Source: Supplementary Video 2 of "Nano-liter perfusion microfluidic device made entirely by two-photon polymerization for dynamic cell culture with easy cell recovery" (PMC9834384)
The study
The authors print a small chip (the "nest") by two-photon polymerization. Ten 50 µm channels carry medium to ten removable "cradles", each with a nozzle, an open-topped cell chamber, an injection channel and a fin. They model and measure the flow, then test the device with living cells.

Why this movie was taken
It is a test of hormone delivery through the device. Immature mouse cumulus-oocyte complexes (COCs, an oocyte with its surrounding cumulus cells; CBA x C57Bl/6 F1 females) sit in the cradle chambers. Left panel (-FSH): medium without hormone; right panel (+FSH): medium with 50 mIU/mL recombinant human follicle stimulating hormone. Three docked cradles are seen in each. Transmitted-light stereomicroscope images, no fluorescent marker; the colour is not a reporter. The protocol was 1 h of flow (about 600 nL/min per channel), then 16 h static, at 37 °C, imaged every 5 min. The printed clock runs 00:00 to 16:00 (h:min); whether it includes the flow hour is not stated. Scale bar 200 µm.

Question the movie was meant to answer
Does the appearance of the COCs change during culture in the device, and does it differ with and without FSH?

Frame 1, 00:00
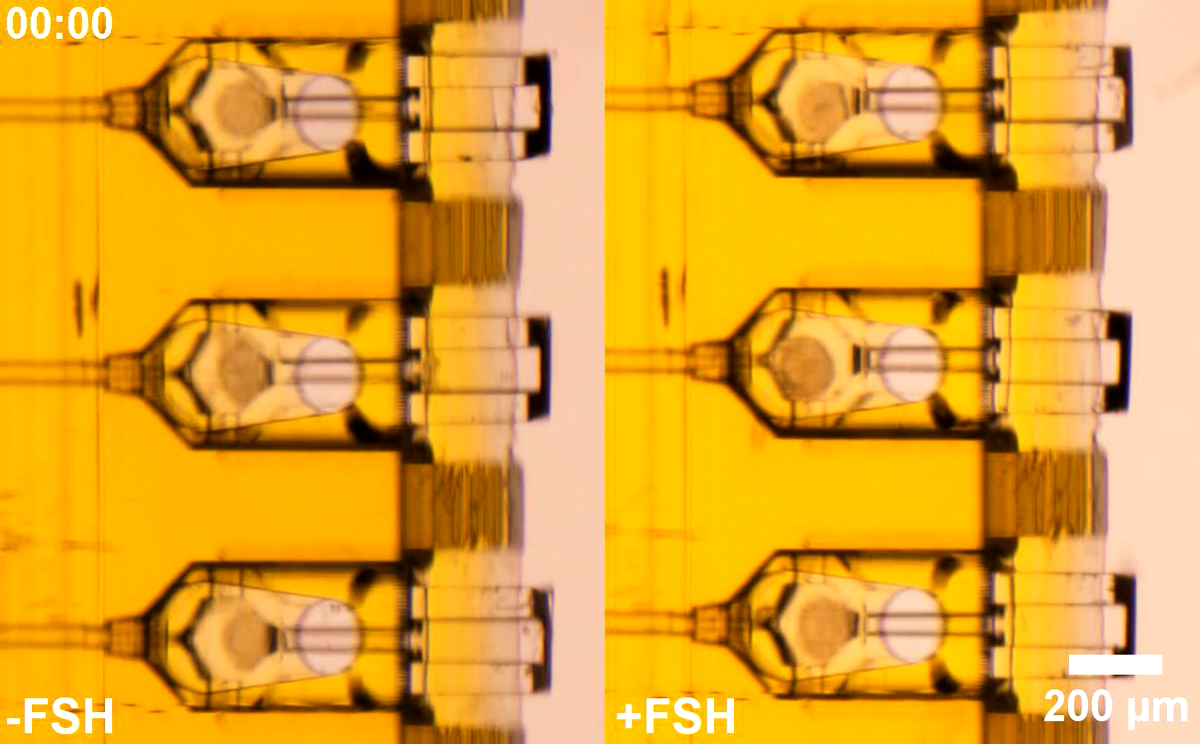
Each cradle chamber holds one immature cumulus-oocyte complex: an oocyte in its zona pellucida, surrounded by cumulus cells that feed it through gap junctions on fine processes crossing the zona. In mouse, FSH binds receptors on the cumulus cells, not the oocyte, and raises cAMP. With EGF-like ligands and oocyte-secreted factors, this switches on Has2 and matrix-linking proteins such as TNFAIP6. The cells then secrete hyaluronan, cross-linked with serum-derived inter-alpha-inhibitor heavy chains where available, and the swelling gel pushes them apart over hours. This is cumulus expansion, which normally accompanies meiotic resumption and aids ovulation and fertilization. An oocyte freed from the follicle can resume meiosis without FSH, so expansion, rather than maturation, should distinguish the two media.

At 00:00 all six complexes are compact. Each is a dense, granular mass with a mean width of roughly 120-135 µm and mostly clear medium around it, as expected of a cumulus still held together by cell contacts with little matrix between. A hazy fringe around the middle and lower -FSH complexes may be a few looser outer cells. The pale circle beside each complex is part of the cradle. The sizes are well matched, but the positions differ: the middle +FSH complex lies against the nozzle end, the other five nearer the opposite end. The upper +FSH complex already shows a faint rounded zone inside, probably the oocyte, lying off-centre. Its nucleus cannot be resolved, so meiotic stage cannot be read.

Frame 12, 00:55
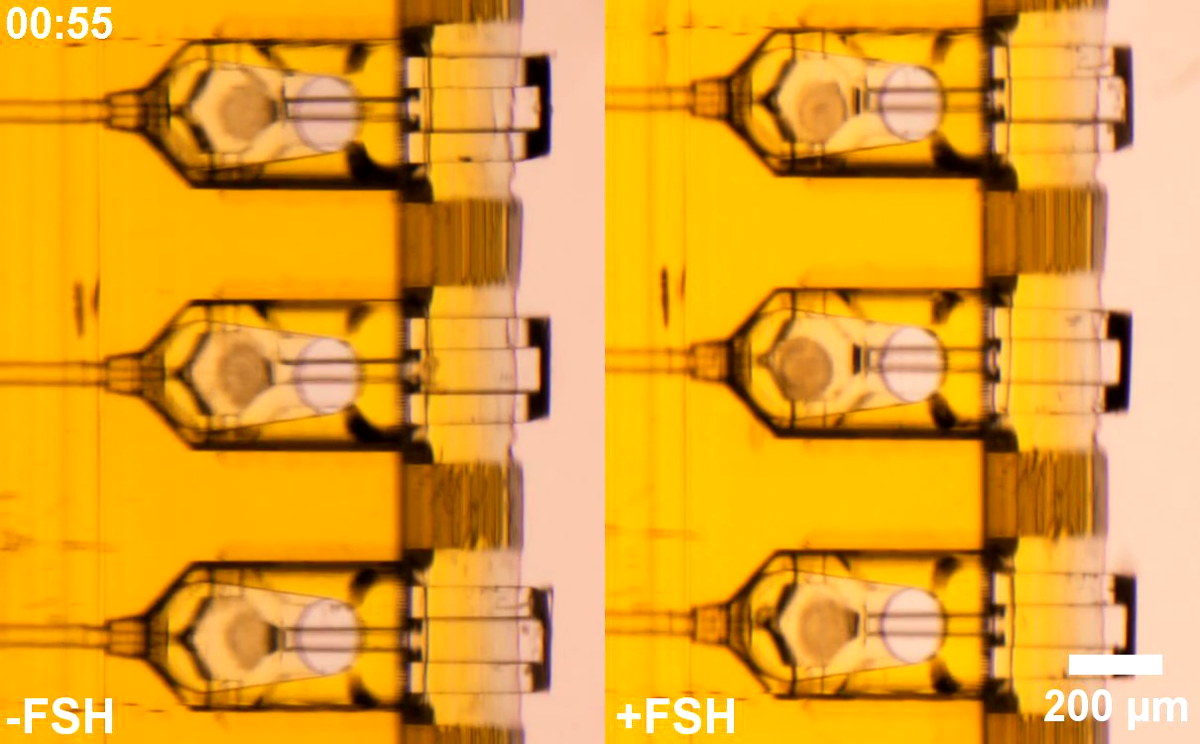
All six complexes stay compact through the first 55 minutes, with or without FSH, so neither group has built enough matrix to push its cells apart. If anything, several draw in slightly: the free edges of the -FSH complexes and of the middle +FSH complex retreat by about 3-5 µm, and the hazy fringe beside the middle control fades. Early tightening or settling after loading could do this, and a small drift in focus contributes.

This silence does not mean that FSH has failed to arrive or act. In other mouse work, cAMP rises within minutes, but the EGF-like ligands and then Has2 must be transcribed and translated before hyaluronan accumulates, so swelling takes several hours. The +FSH cumulus cells are probably in this hidden signalling phase, though nothing here shows it.

The complexes also stay essentially in place and intact. If the clock includes the flow hour, perfusion is not visibly displacing them or stripping their cumulus cells.

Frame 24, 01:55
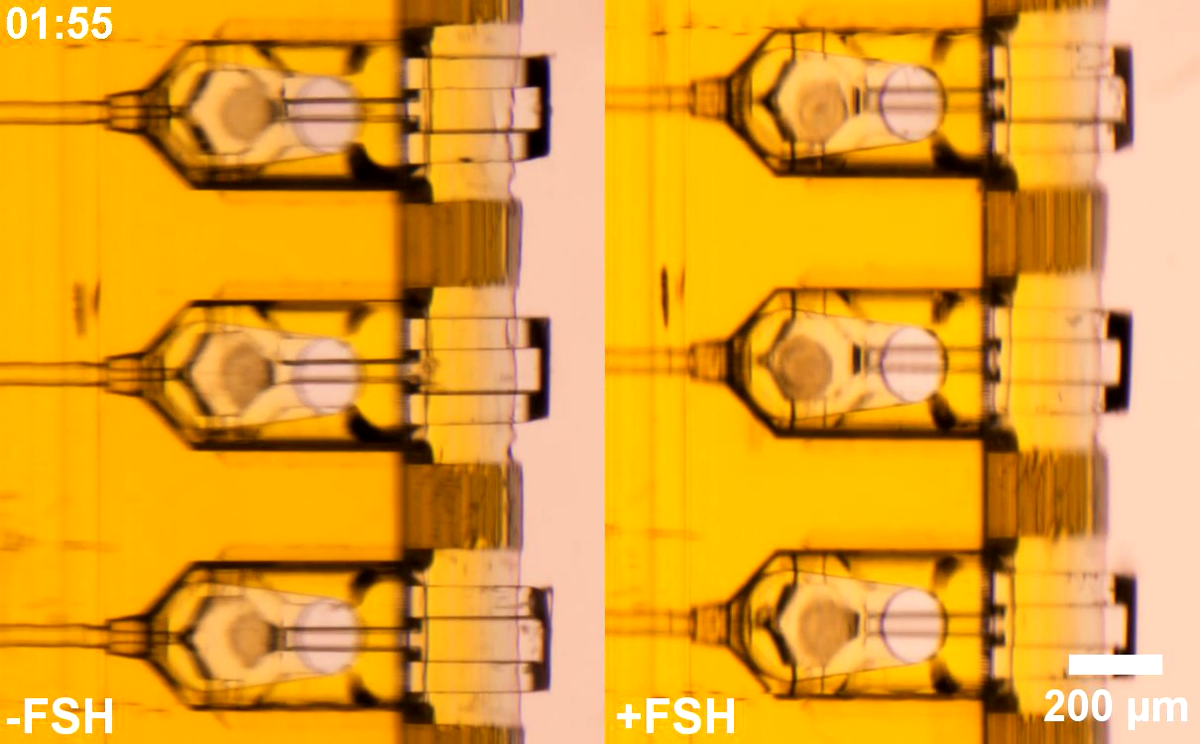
The -FSH cumulus draws in while the +FSH cumulus holds its size, so the two groups already differ slightly at nearly two hours. The lower control loses most, its free edge having retreated about 10 µm since the start; the upper and middle controls have each drawn in by about 7-8 µm. The three +FSH complexes keep their outlines to within the blur. Without hormone, the cells may be packing more tightly, settling, or losing loose outer cells; focus drifts in this interval too, so the exact amount is uncertain.

No complex has expanded yet, so any hyaluronan made so far is too little to swell the cumulus measurably. This fits the lag expected if FSH is acting through new gene expression: in other mouse work, Has2 transcripts rise over the first few hours, before the gel visibly expands.

If the clock includes the flow hour, perfusion stopped near the start of this interval, and the complexes did not jump. In other work, stripped mouse oocytes lose their nuclear envelope about 1 h after meiotic arrest is lifted [PMC10239409], but the cumulus hides any such step here.

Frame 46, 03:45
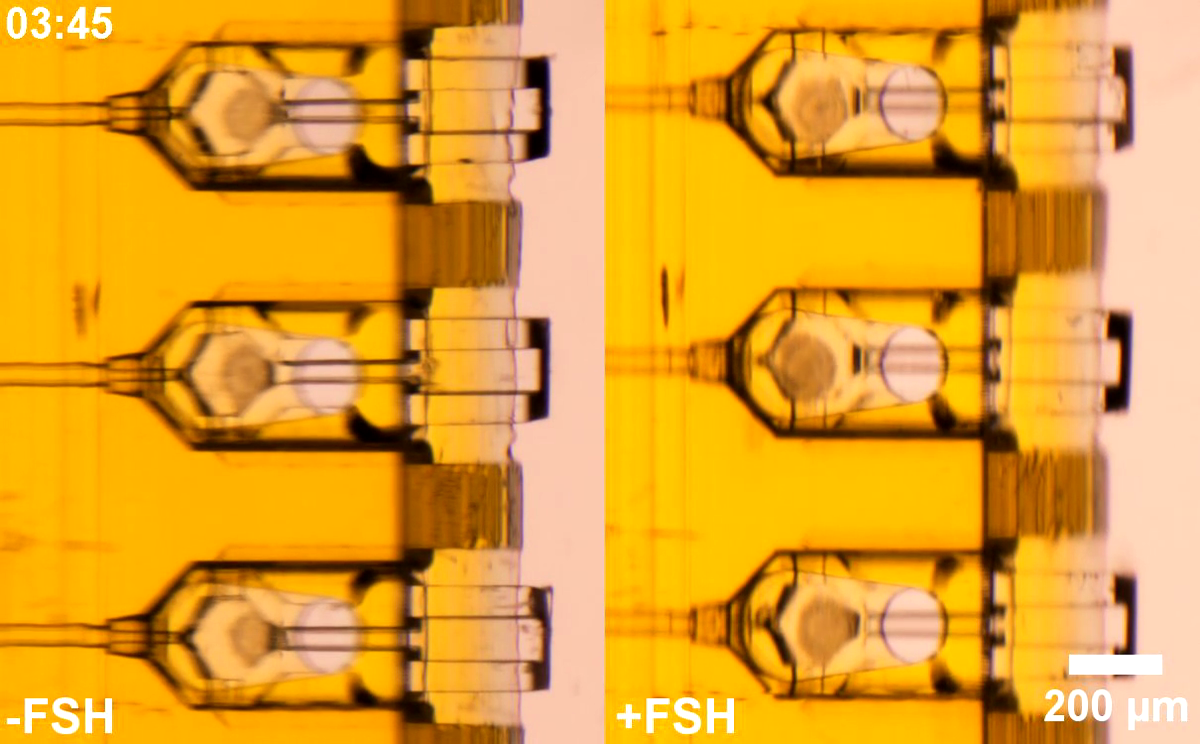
The +FSH cumulus begins to swell in this interval. The middle +FSH complex starts moving its free edges outward at about 02:45, and by 03:45 they have advanced some 7-8 µm into clear medium. The upper one broadens along its free side over the same period, while the lower one has barely moved. All three +FSH complexes also become optically denser by a few percent. The -FSH complexes do the opposite: their mean widths fall to about 120, 125 and 100 µm, and they do not darken. The opposite directions make a shared focus change an unlikely cause.

The +FSH cells have probably passed from signalling to matrix production. In other mouse work, Has2 and Tnfaip6 are highly expressed about 4-8 h into maturation or after ovulation induction [PMC10239409], so swelling here starts on the early side, unless FSH reached the cells before the clock began. The darkening is unexplained: a thicker mass, or cells rounding and blebbing as they loosen, would both scatter more light. Swelling this small still needs to continue before it can be called expansion.

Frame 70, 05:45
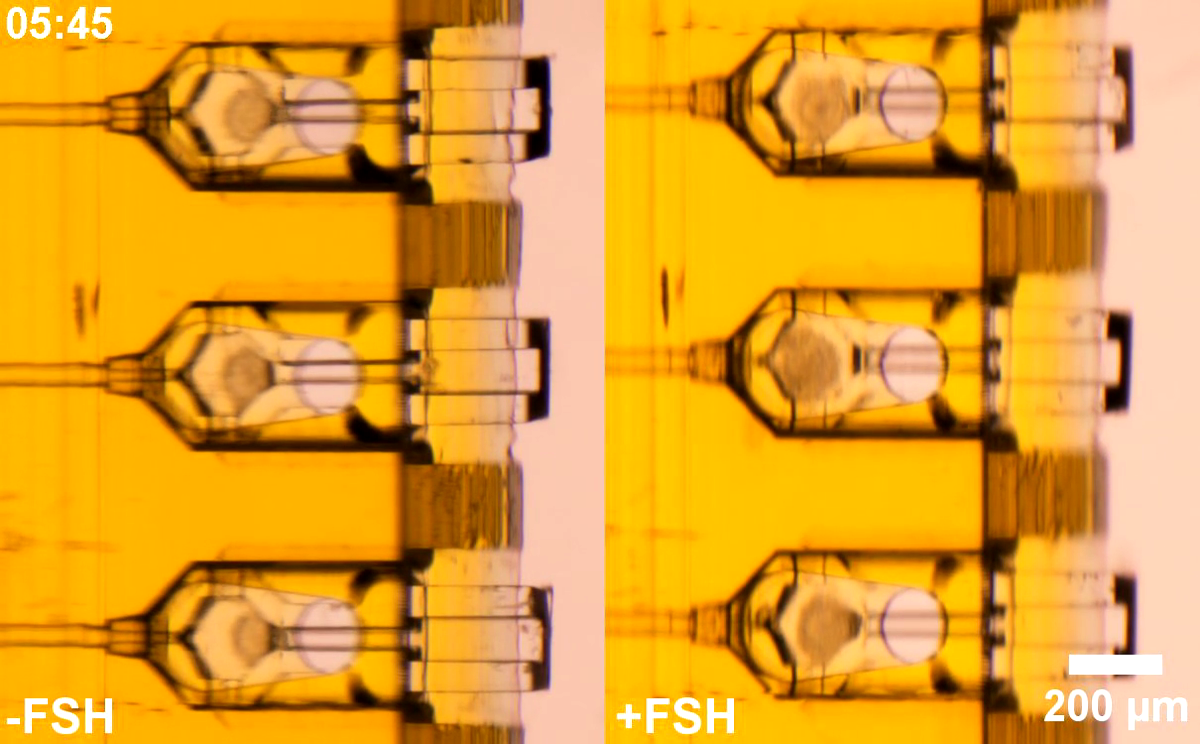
The +FSH cumulus cells go on expanding, with the middle complex leading. Its free edges have moved another 6-11 µm since 03:45, taking it to about 145 µm along the chamber and somewhat more across it. The upper complex spreads along its free side, and the lower one advances by about 5 µm. All three stay denser to light than at the start. The -FSH complexes keep their narrowed outlines, near 120, 120 and 100 µm, so the two media are diverging.

The timing fits hyaluronan accumulating enough to take up water and push cumulus cells apart. The middle complex swells away from the wall beside it and into open medium, so its growth is one-sided; whether the outer cell layers loosen first cannot be resolved. Fine parallel streaks across the +FSH cells come from directional blur that also affects the cradle, so they are not evidence of loosening. The uneven pace probably reflects differences in cumulus cell number or receptor level, or in local hormone supply. Flattening against the chamber floor could also widen a complex, so continued spreading in all three would make the case firmer.

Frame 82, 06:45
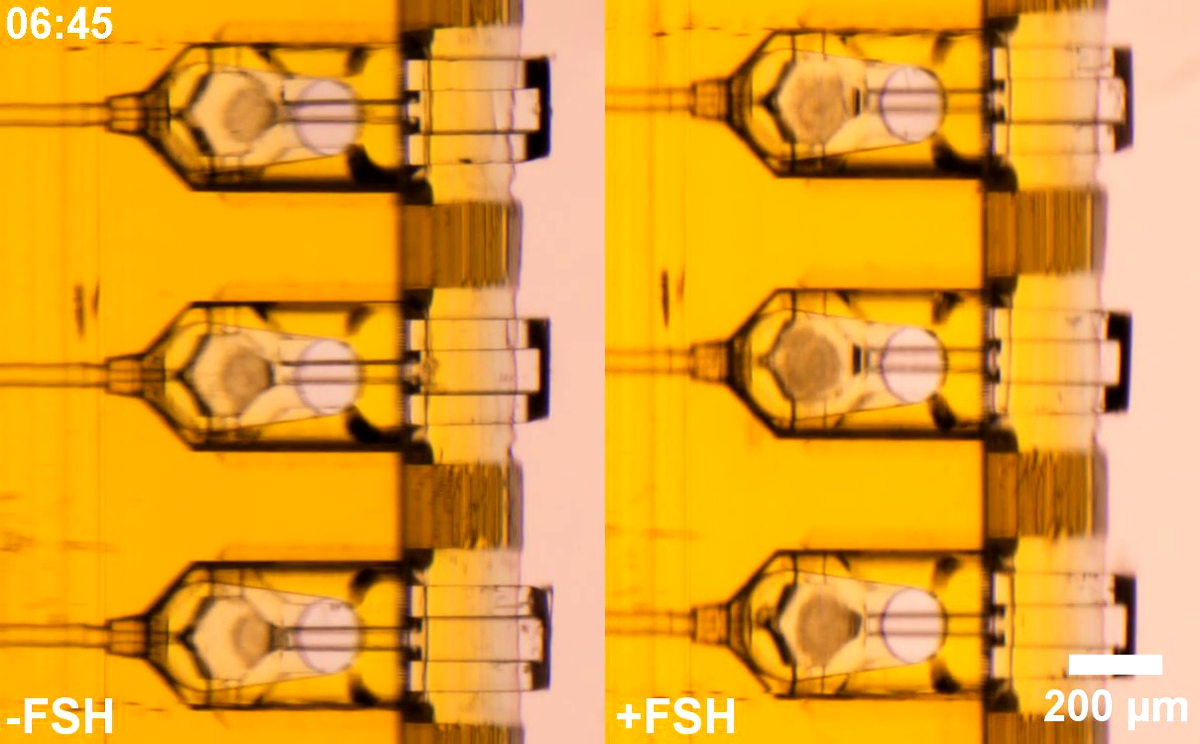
The widened +FSH cumulus holds its gain over this hour and adds a little to it. The middle +FSH complex stays near 145-150 µm, its free edge advancing only about 3 µm. The upper and lower ones measure roughly 140 µm, with similarly small gains. The -FSH complexes stay compact, so the difference between the media persists and grows only slightly.

That the widening lasts argues against a brief focus change, though slow settling or flattening is still possible. All three +FSH complexes are now larger than at the start, while all three controls are smaller, so the response already looks shared although its size is uneven. The +FSH cumulus cells are probably still secreting hyaluronan and cross-linking it into a gel, with many cell contacts not yet released; the mass remains dense, at or near its darkest, as it would if the cells were not yet widely spaced. The rounded zone inside the upper +FSH complex has been there from the start, so it marks the probable position of the oocyte and says nothing about loosening.

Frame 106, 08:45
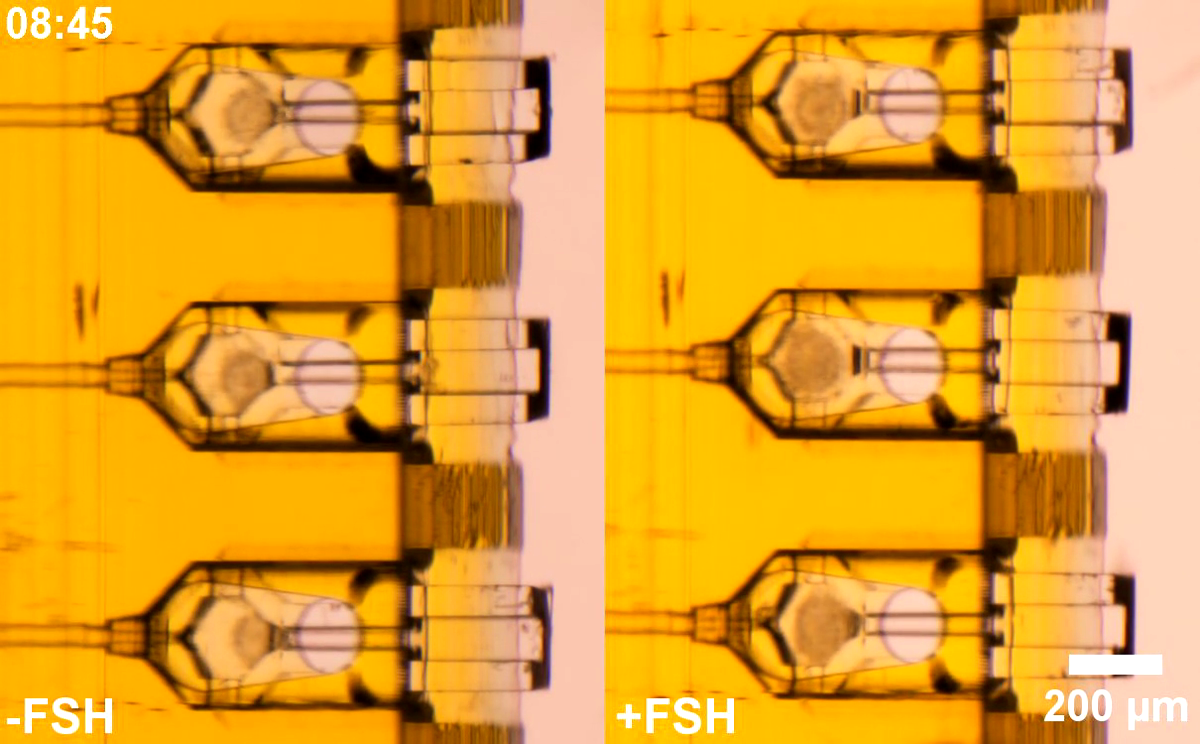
The middle +FSH cumulus swells strongly in these two hours. Its free edges move about 11-12 µm further into the chamber, making it about 155-160 µm along the chamber and somewhat more across, and its centre begins to pale. The lower complex grows on its nozzle side by about 5 µm, and the upper one changes least, staying near 140 µm and still dense. The -FSH complexes keep their smaller outlines, so the difference between the media is now plain.

Paling at the centre of a growing mass is what hyaluronan gel between the cells would produce, since fewer cells then lie in each light path; this is the first sign of cells spreading apart rather than just of a larger outline. The rounded zone in the upper complex is clearer now, but focus is also sharper, so it gives no evidence of thinner cumulus.

The middle complex's free edge has advanced at about 4 µm per hour since 02:00. In other mouse work, with EGF and serum, the cumulus spread at about 5.6 µm per hour, fastest in the first 8 h [PMC10239409]. The +FSH response is therefore not unusually slow in its fastest complex, and the laggards may differ in cell number, receptors or hormone supply.

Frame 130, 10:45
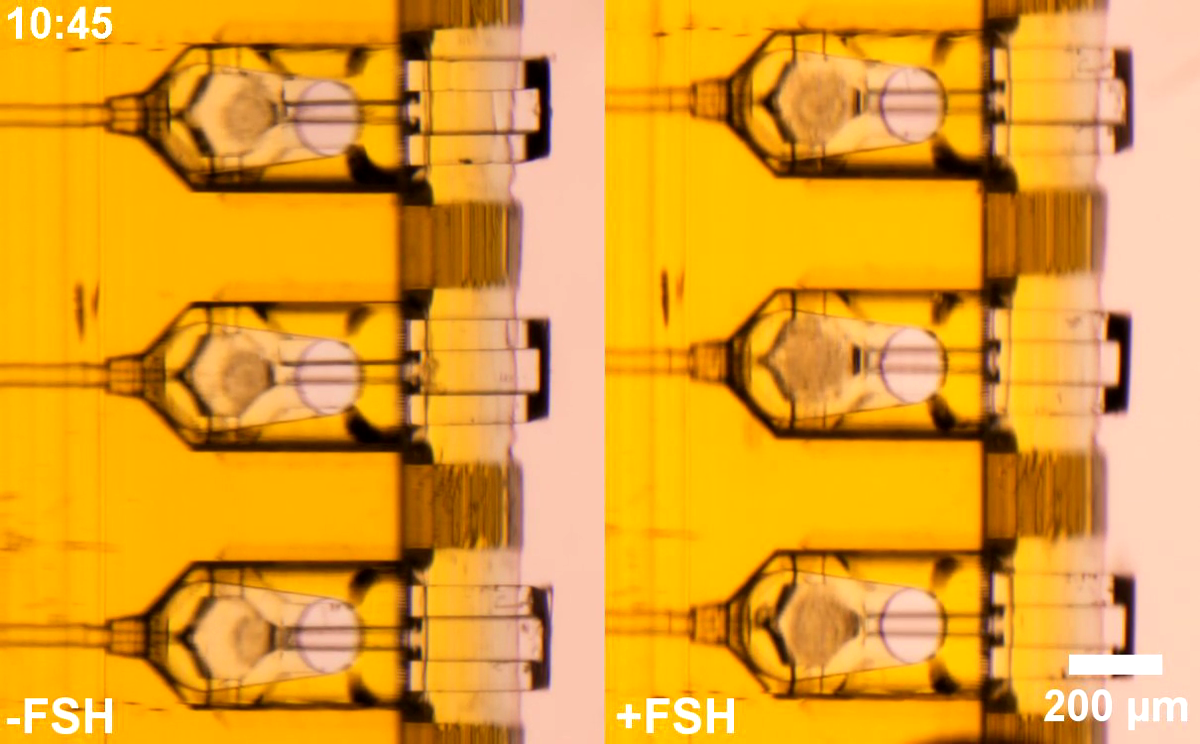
The +FSH cumulus cells now expand in all three complexes, including the laggards. The middle complex spreads up to the far chamber wall and nearly to the opposite end, its round edge giving way to an irregular outline, at about 160 µm along the chamber. The upper one spreads along its free side to about 140 by 160 µm. The lower one advances about 10 µm toward the nozzle, its fastest growth so far. The middle and lower masses become paler as they spread. The -FSH complexes stay rounded at about 120, 120 and 100 µm, so their cumulus remains compact under the same culture conditions.

Widening together with lost edges and falling density fits hyaluronan gel taking up water and separating the cells better than settling alone, though height cannot be measured. The change is gradual, as expected of continuing secretion and cross-linking rather than sudden cell release. Chamber walls are beginning to limit the middle complex, so its width may now understate its swelling. The rounded zone within the upper complex stays visible and in place while cells spread around it, as expected if only the cumulus expands; oocyte maturation still cannot be judged.

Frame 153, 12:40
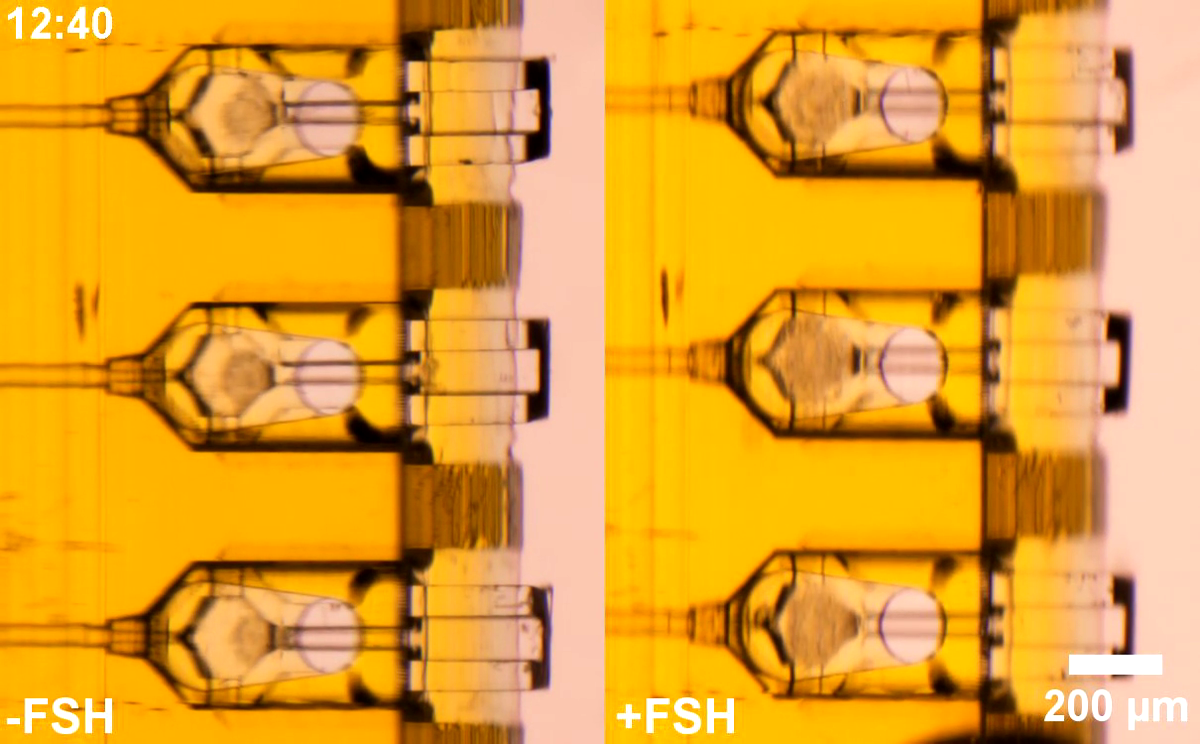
The +FSH cumulus cells keep spreading as gel probably continues to accumulate between them. The lower complex advances a further 8 µm or so toward the nozzle, losing its rounded edge as it fills the angular end of its chamber, and is now about 155 µm along the chamber. The middle complex still fills in on its free side and reaches the end wall opposite the nozzle, at about 175 µm. The upper one spreads faintly toward the nozzle. Across the chamber all three now extend about 180-200 µm, a figure that blur along this direction probably inflates. The middle mass is clearly paler than at the start, while the other two have only returned toward their starting density. The -FSH complexes remain rounded and small.

The late gain in the lower complex suggests that the complexes differ in when they respond rather than in whether they respond. The middle complex has little open floor left, so further swelling could go upward through the open top, unseen from this view. Width is therefore becoming a poor measure of expansion in the +FSH group.

